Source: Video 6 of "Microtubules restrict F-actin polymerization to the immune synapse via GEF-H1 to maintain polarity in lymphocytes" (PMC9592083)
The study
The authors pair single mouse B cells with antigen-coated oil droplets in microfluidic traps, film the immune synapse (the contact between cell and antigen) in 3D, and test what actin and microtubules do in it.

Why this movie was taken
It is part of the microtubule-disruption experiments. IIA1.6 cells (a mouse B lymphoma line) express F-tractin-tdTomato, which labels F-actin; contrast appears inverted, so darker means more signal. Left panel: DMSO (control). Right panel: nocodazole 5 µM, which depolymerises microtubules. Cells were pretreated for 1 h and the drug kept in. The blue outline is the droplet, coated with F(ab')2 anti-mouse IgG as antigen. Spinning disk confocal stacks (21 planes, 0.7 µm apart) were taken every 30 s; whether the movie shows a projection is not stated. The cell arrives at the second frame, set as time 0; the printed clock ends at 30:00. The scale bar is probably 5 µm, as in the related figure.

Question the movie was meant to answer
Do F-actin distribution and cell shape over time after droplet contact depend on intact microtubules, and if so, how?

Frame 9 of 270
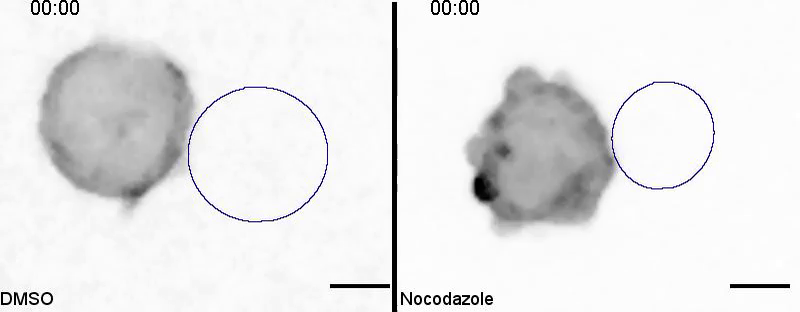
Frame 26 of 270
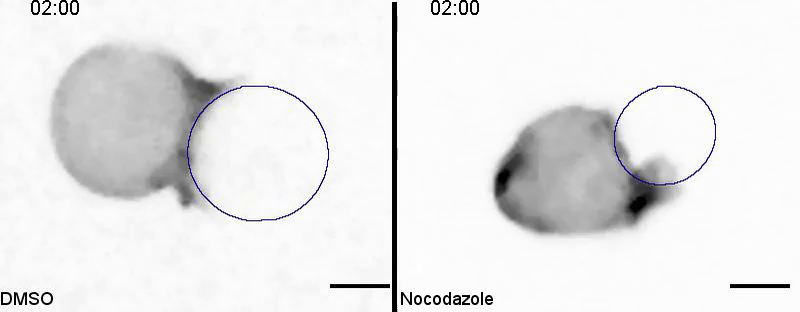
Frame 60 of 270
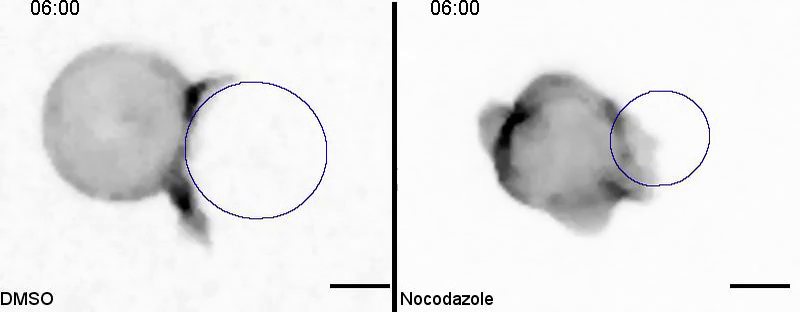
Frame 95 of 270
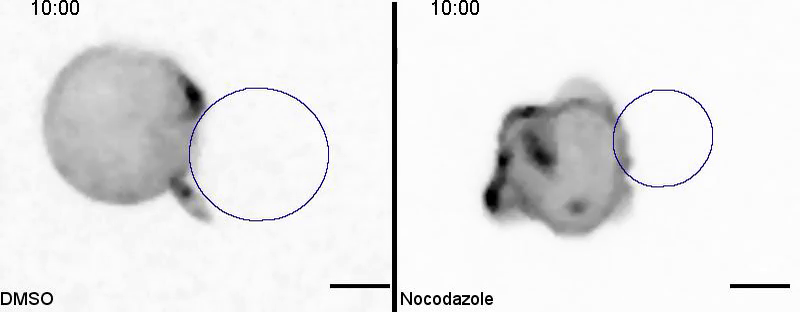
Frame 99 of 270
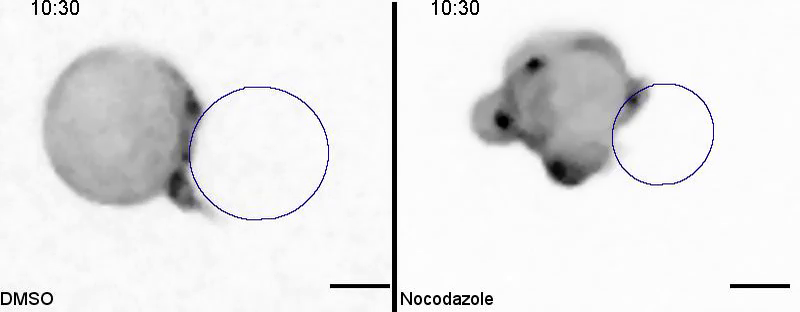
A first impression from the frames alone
The phenotype comes in phases: lumpy on arrival, calmer and antigen-engaged for about 5 min, then taken over by blebbing. Seen: the cell arrives with several blebs (00:00). From 01:00 to 05:30 it is smoother, has F-actin at both contact edges, and from 02:30 lays a pale extension over the droplet. Rear lobes then grow, the extension withdraws by 07:30, and large multi-lobed shapes dominate from about 10:00. The summary's near-contact share of F-tractin signal falls from 30% before 07:00 to 4% afterwards. Microtubules should already be lost after 1 h of drug, so their loss alone does not predict a calm interval or its timing. Inference: receptor signalling, perhaps Rac/Arp2/3, briefly restrains RhoA contractility, which escapes as early signalling fades. Alternatives are recovery from the stress of loading, a drop in adhesion, cumulative light damage, or chance in one cell.

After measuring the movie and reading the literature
Drug-treated B cell grips antigen, then lets go
In one B cell without microtubules, actin gathers at the antigen droplet, fades there by about seven minutes, and the cell's shape becomes more restless; neither of two other drug-treated cells measured shows the same sequence.

The claim is that a B cell without microtubules passes through timed phases: lumpy, calm and engaged, then blebbing. It rests on one cell; 0 of 2 other measured microtubule-depleted cells repeat it. The tests needed for its cause (more aligned cells, BSA droplets with drug, RhoA or Rac sensors, light-dose control) cannot be run here.

Part is real. In the Video 6 nocodazole cell, bright F-tractin collects at the droplet and a pale sheet spreads over it from about 2 min. Its bright share near the droplet peaks at 0.56 at 3 min, slides down, and averages 0.33 before and 0.04 after 7 min; the sheet mostly goes at 7.5 min. As a share of all cell signal the fall is milder, 0.24 to 0.13. Around 6 min the outline becomes more restless, 0.14 to 0.26 shape change per 30 s, against about 0.1 in DMSO, which itself rises slightly.

The phases of blebbing are weaker. Solidity is equal at arrival and in the 'calm' period (0.942), then about 0.92. The protruding fraction shows no significant switch. Rear lobes appear at 01:00, 03:30 and 04:30.

Other cells differ. Video 8's nocodazole cell, which also overexpresses RhoA WT, blebs from its first image, has little contact actin until late, and becomes steadier. The Fig 6F siCtrl nocodazole cell is multi-lobed at 5 min. Video 9's nocodazole + p-nitroBlebbistatin cell loses early contact actin, mostly by 1.5 min, does not bleb, and becomes slightly more restless from 9.5 min. So contact actin is lost in 2 of 3 measured cells, at different times; the calm interval is in 1 of 3.

Fading receptor signalling fits poorly: mean diacylglycerol reporter stays above control to 30 min in nocodazole (Fig 5K). That is not a Rac or RhoA measurement, so the idea is unsupported, not disproved. Simpler, though inferred, is overlap of the normal early actin burst, peaking at about 3 min in untreated cells, with RhoA-driven deformation that fluctuates throughout. Fig 5L's preserved synaptic pattern warns against assuming contact actin is generally lost.

The paper shows this same cell at four times (Fig 5D) and proposes that microtubules maintain the synapse, but the figures opened give one value per cell; Fig 7G plots a gradual aspect-ratio rise with blebbistatin present. RhoA/ROCK blebbing with unstable protrusions under nocodazole is known in T cells (PMC2808253). What remains new is the timing in one cell.

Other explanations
(a) Receptor signalling (Rac/Arp2/3) briefly restrains RhoA, then fades (first reader), about 7%. For: timing relative to contact in one cell. Against: mean DAG enrichment in nocodazole (N = 4;6 cells) is sustained and higher than DMSO to 30 min (Fig 5K; text). Video 8's nocodazole cell blebs from its first image with no lull; Fig 6F siCtrl nocodazole cell is strongly lobed at 5 min. DAG is not a Rac or RhoA readout, so not excluded.
(b) Chance fluctuation in one cell, about 20%. For: no significant split in bleb fraction; quiet stretch is about 6 time points (3-5.5 min); other cells differ. Against: contact loss is large and lasting.
(c) Cumulative light damage, about 5%. Against: the DMSO cell stays round over the same 30 min (identical light not stated); Video 8 nocodazole cell becomes calmer under imaging. No dose control.
(d) Recovery from loading stress explaining arrival blebs, about 5%. For: a RhoA WT DMSO cell is lumpy at 0 and round at 5 min (Fig 7-supp 1A; solidity 0.952 to 0.978). Nocodazole with a BSA droplet is not shown.
(e) Focus, cropping or display artefact, about 3%: no sign; repeated frames are playback padding.

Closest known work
Nearest: PMC9592083 (source, opened): same cell, same deformation, RhoA/GEF-H1 cause. Left as new: only the timing of contact-actin loss in this one cell.
PMC2808253 (opened): nocodazole T cells bleb through RhoA/ROCK, lack stable lamellipodia and uropods, form protrusions that soon retract; no antigen contact, no contact-aligned phases.
PMC10715734 and PMC9047714 (search openings only): B cells spread on antigen then contract; similar order, different perturbations and geometry.
PMC7028084 (opening only): partial Arp2/3 loss triggers T-cell blebbing; general lead, not a test of this.

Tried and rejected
Solidity and opening-based bleb fraction as phase markers: they do not separate arrival from the 'calm' period, and contact ruffles lower solidity in DMSO. Segmentation failed on two faint panels (Video 7 control 1, areas 14-26 µm2; Video 8 RhoA DN nocodazole, solidity about 0.5); numbers discarded. RhoA CA cells (Video 7) give no common timing: one lobed from the start, one becomes pear-shaped and stays so. Video 8 nocodazole cell overexpresses RhoA WT and Video 9 has p-nitroBlebbistatin, so neither is an exact repeat. Videos 5 and 11 viewed only. No source-data tables to re-plot other nocodazole cells.

